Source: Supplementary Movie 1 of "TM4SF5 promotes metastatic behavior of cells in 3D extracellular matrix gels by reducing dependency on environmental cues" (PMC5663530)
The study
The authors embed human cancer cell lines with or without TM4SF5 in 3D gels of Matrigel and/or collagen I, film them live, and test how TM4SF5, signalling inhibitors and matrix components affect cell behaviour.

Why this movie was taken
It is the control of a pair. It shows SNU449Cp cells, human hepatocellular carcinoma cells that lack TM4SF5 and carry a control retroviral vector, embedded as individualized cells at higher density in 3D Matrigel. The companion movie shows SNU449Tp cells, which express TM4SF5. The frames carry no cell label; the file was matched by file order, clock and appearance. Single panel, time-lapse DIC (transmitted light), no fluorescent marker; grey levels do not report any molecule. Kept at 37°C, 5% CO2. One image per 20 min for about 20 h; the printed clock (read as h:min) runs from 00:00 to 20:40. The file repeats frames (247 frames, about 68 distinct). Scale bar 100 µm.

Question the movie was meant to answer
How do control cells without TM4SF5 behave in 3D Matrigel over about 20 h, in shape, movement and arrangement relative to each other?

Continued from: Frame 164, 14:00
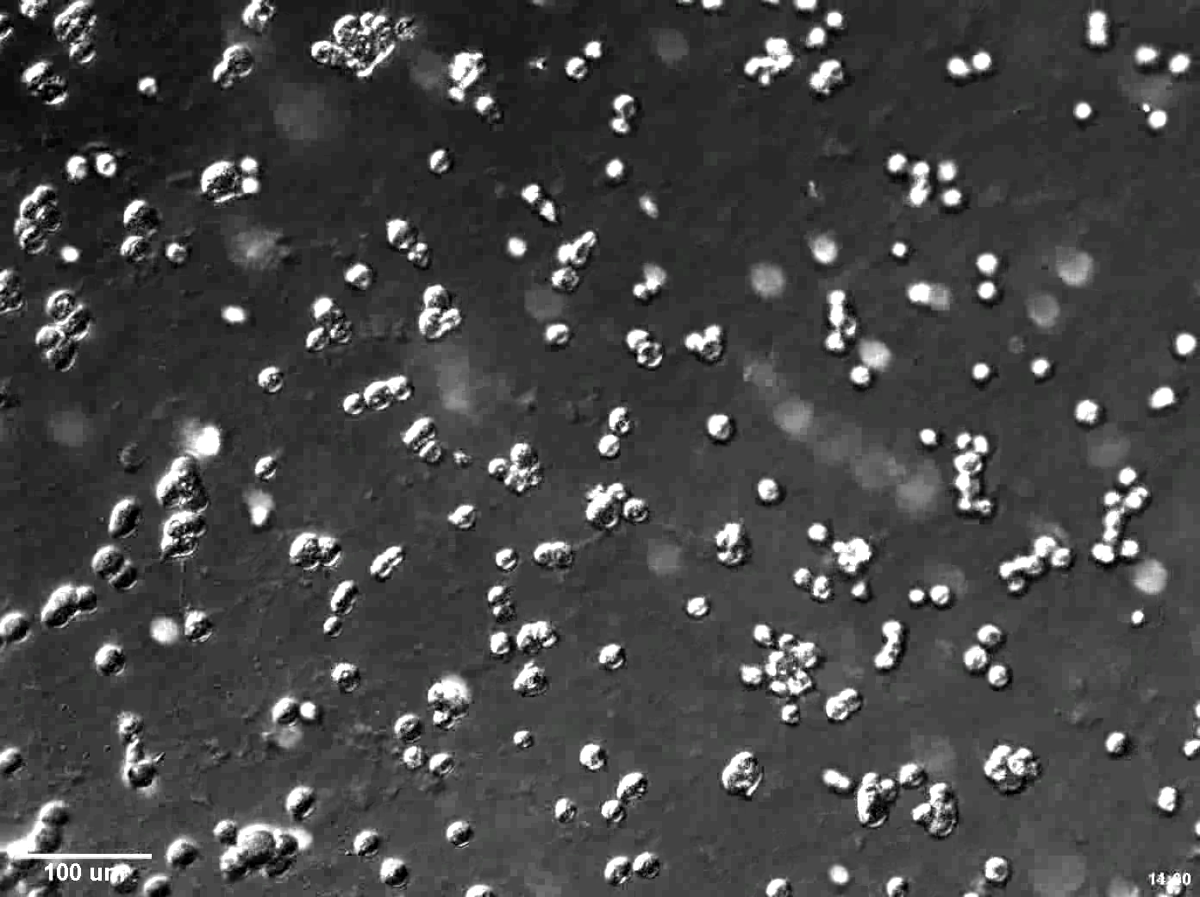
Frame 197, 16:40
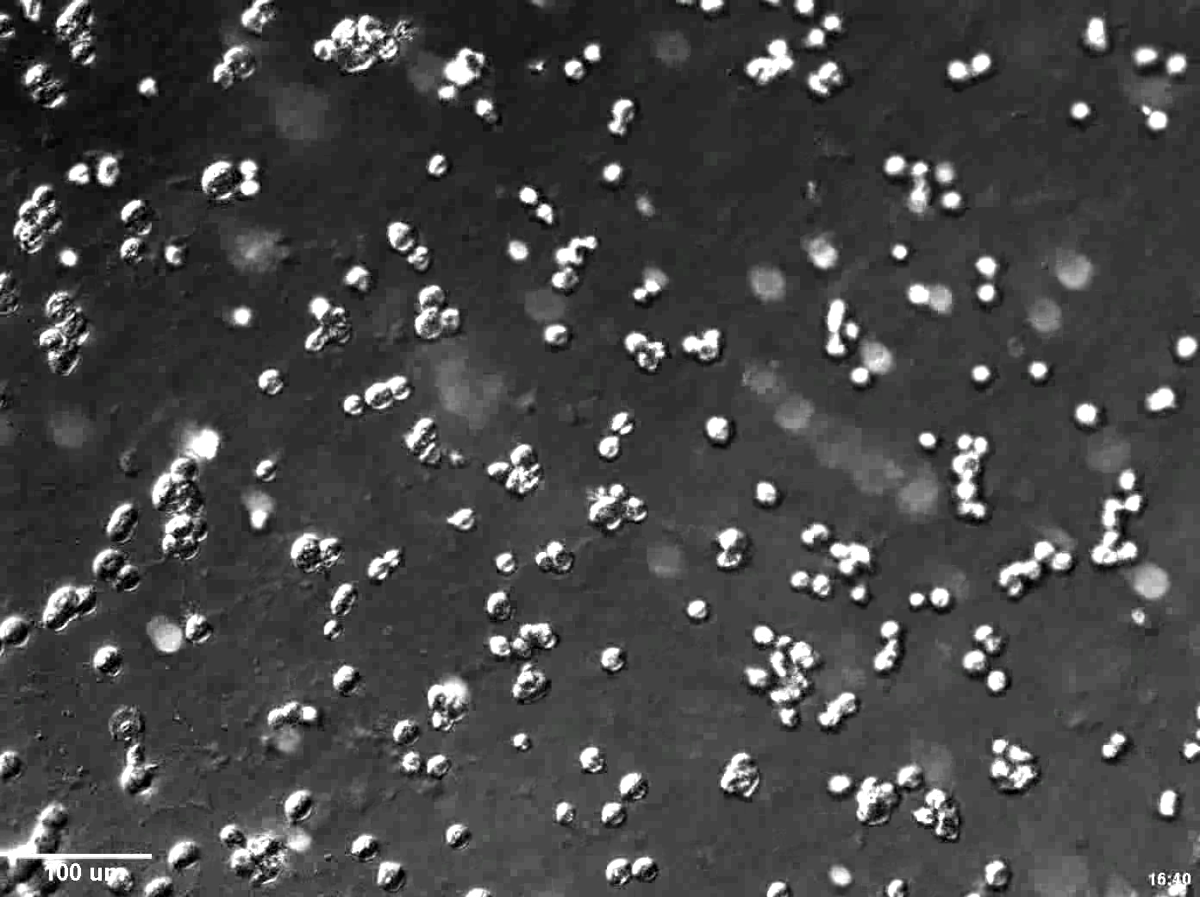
The cells now loosen several compact groups without scattering, and a few at the lower left probably die. The large lower-right-centre cluster opens into short strings around gaps, mainly between 14:20 and 15:20. The rounded group at lower right pushes one cell outward over the same period, then resolves into smaller bulging lobes. Cells probably rebalance cortical tension and adhesion, rounding individually while enough contact or gel confinement keeps them together; focus also slowly worsens on that side, so fine outlines there are less certain.

The lower-left events are of another kind. One cell turns from a small rough sphere into a broad, flat, ring-textured disc between 14:40 and 15:00, and a nearby large smooth body, about 30 µm across, breaks up between 15:00 and 15:20 into a rough, granular mass that persists. Abrupt loss of a smooth outline fits swelling and rupture or heavy blebbing better than relaxed adhesion, though without a death marker this stays a guess.

Growth from within gains some support: near the right edge, a solitary round cell becomes two touching lobes between 16:20 and 16:40, and a pair beside the large cluster gains a lobe by 16:00. Division is likely for the first. Most single cells stay round and in place, so opening a group does not lead to invasion here.

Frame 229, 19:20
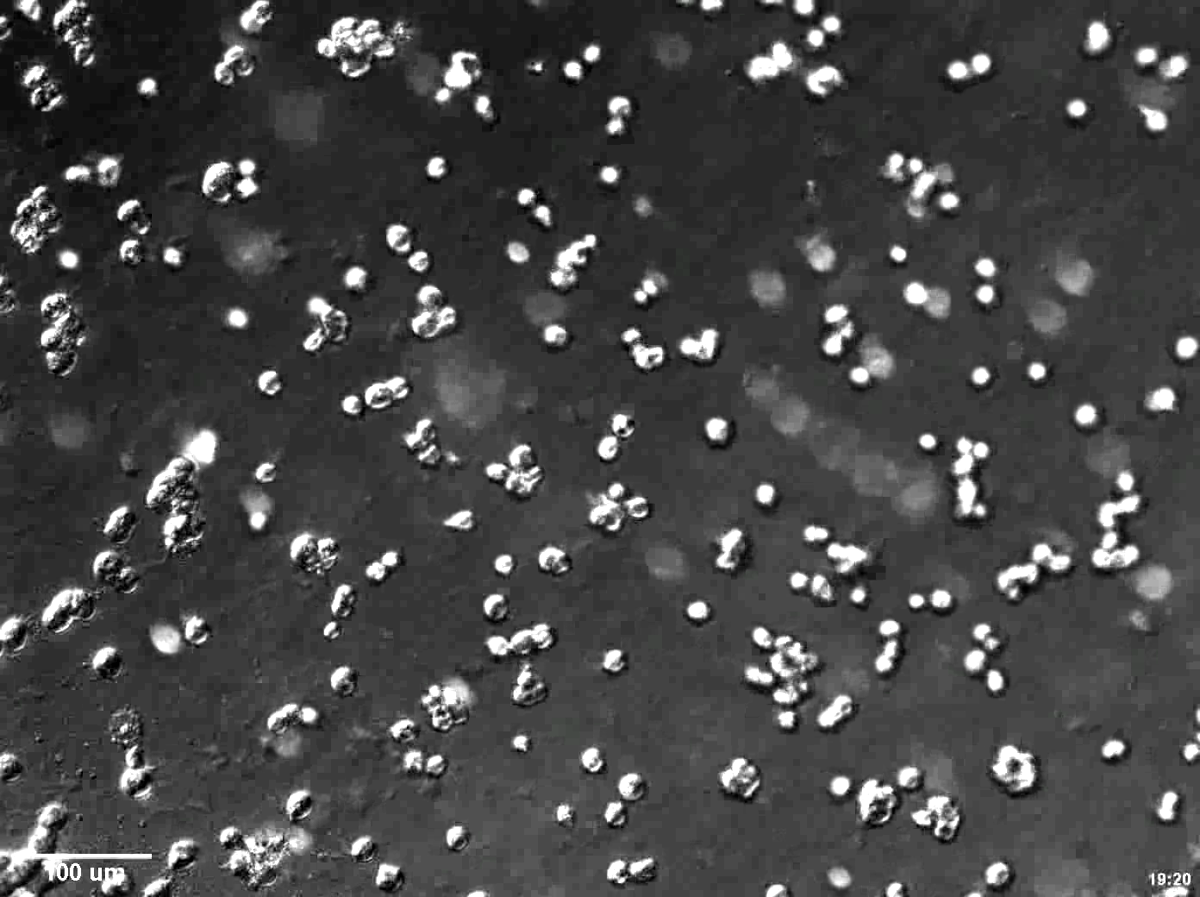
The cells keep exchanging loose and compact arrangements inside their groups, with almost no exchange between groups. In the large lower-right-centre cluster, the upper strings curl together around a small gap by about 19:00 while the lower cells stay in a separate row, so its earlier opening was not the start of scattering. One round cell at this cluster's edge becomes two touching bodies between 19:00 and 19:20, a fresh candidate for division. At lower right, the cell pushed out earlier rejoins its group between 17:40 and 18:20, closing a ring of bulging cells around a central gap. It resembles an early lumen, but nothing shows polarity, and cells at different depths, or the slow loss of focus on this side, could look the same. An elongated body at right of centre resolves into separate lobes between 18:20 and 19:00. Probably adhesion and cortical tension stay close to balance, so small shifts in either reshape a group.

The pair that formed near the right edge at 16:40 becomes one oval by about 19:20, repeating what followed the likely divisions at 05:00 and 09:00: two lobes within 20 min, then slow closure over hours. Daughters pressing together would do this, and so would a furrow that regresses.

The ring-textured disc at lower left turns rough and granular, favouring degeneration over spreading. One solitary cell left of centre lengthens into a teardrop with a short tip. Most singles remain round and in place.

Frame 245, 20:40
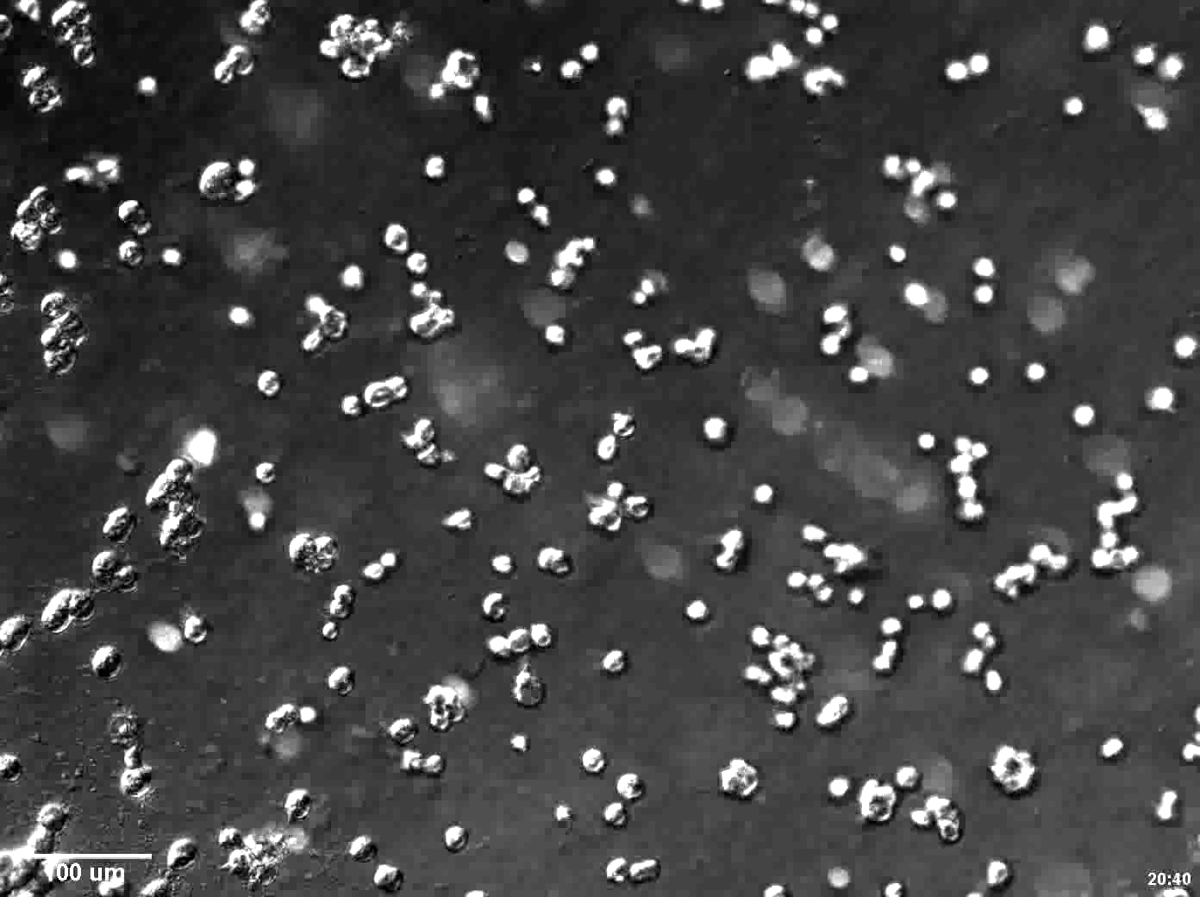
The cells finish the recording still reshaping their groups in place, with no late shift toward invasion or field-wide merging. In a group left of upper centre, the rounded upper cell is whole at 19:40 and replaced by two smaller bodies at 20:00. That speed and the rounding beforehand fit division, though fragmentation or cells turning in depth cannot be excluded. Below centre, a joined row separates into three distinct touching cells, while the lobed body beneath it rounds into a smoother, paler disc by 20:20; swelling or a change in focus could explain that.

The lower-right ring keeps its central gap, and the upper part of the neighbouring large cluster closes into a second, smaller ring. The arrangement is more than momentary but still not proof of a lumen, because both lie where focus is poorest. Among the left-hand groups, a strand still links a pair to the group above without drawing them together, while the strand that had reached the single cell below is no longer visible.

Over the full 20 h, isolated cells end about 12 µm from where they began, mostly in a shared direction; once that common drift is removed, their typical own displacement is only about 4 µm, a fraction of a cell diameter. One cell toward the upper left did move about 25 µm. These control cells mostly stay rounded and form small, reversible local clusters. Adhesion and cortical tension probably act over short range; attributing this to missing TM4SF5 requires the companion movie.

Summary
SNU449Cp cells in Matrigel behave as sticky, contractile bodies that reshape with neighbours they already touch or nearly touch. Adhesion probably widens contacts while cortical actomyosin rounds the group; no molecule is seen. At 00:00 the cells are round singles, pairs, chains and loose clumps. By 03:20 touching cells draw together, as when the three-cell row at lower centre becomes one oval, and compaction continues to about 06:00. From the first two hours to about 08:40 a few neighbours also join, across gaps of only about 6 to 8 µm, less than half a cell diameter.

Compaction is reversible from about 07:00, when an upper-centre pair and an elongated group show separate cells again. Other smooth bodies regain lobes by 14:00, and the large lower-right-centre cluster opens further between 14:20 and 15:20, then curls partly closed by about 19:00. Solitary cells sometimes split into touching pairs within one 20 min step, most convincingly near 05:00, 09:00 and 16:40, and the halves then press together over hours, so division probably adds to groups. A few cells at lower left break up or flatten around 15:00 and probably die. At 20:40 most singles are still round and near their starting neighbours. Slow, shared displacement of about 12 µm fits gel or stage drift, not migration.

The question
Control cells stay mostly rounded, move little relative to one another (typically about 4 µm in 20 h) and form small local clusters that reshape without merging across the field or scattering. The movie answers this clearly for one field: comparing 00:00 with 20:40 shows persistent singles and gaps, 00:00 with 03:20 shows early compaction, and 11:20, 16:40 and 20:40 show later remodelling. The only clear protrusion on a single cell is one short tip. In the companion movie of TM4SF5-expressing cells, matched by file order, cells instead gather within hours into large masses that send out long spikes, so the contrast fits a role for TM4SF5, though one field each cannot prove it. It answers only partly why. One focal plane hides movement in depth, focus worsens toward the right, 20 min intervals can miss brief protrusions, and without a viability marker low motility could include unhealthy cells.

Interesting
Compaction reverses without dispersal. The lower-centre oval seen at 03:20 is grape-like at 20:40. Contacts may be immature, or cortical tension may fluctuate. In another companion movie the same control cells treated with a ROCK inhibitor spread, elongate and link into networks, which suggests that ROCK-driven contractility helps keep them round here. I am fairly sure of the shape changes, less of the cause; label cadherin and myosin, image in 3D, and block cadherin.

The lower-right group forms a ring around a central gap, present from about 18:00 to 20:40. It could be an early lumen, a loss of central cells, cells lying at different depths, or partly an effect of poor focus. Confidence in a lumen is low; confocal stacks with apical, basement-membrane and death markers would separate these.

Some pairs probably arise by division and stay together, which would let clusters grow clonally without migration. Confidence is moderate for the 05:00, 09:00 and 16:40 events, since each is abrupt, but each pair later closes into one outline, so failed cytokinesis is an alternative. Other doublings are weaker: one upper-centre pair that seemed to divide had been a pair from the start. Nuclear labelling, mixed-colour cells and a division inhibitor would measure how much clusters owe to division versus joining.

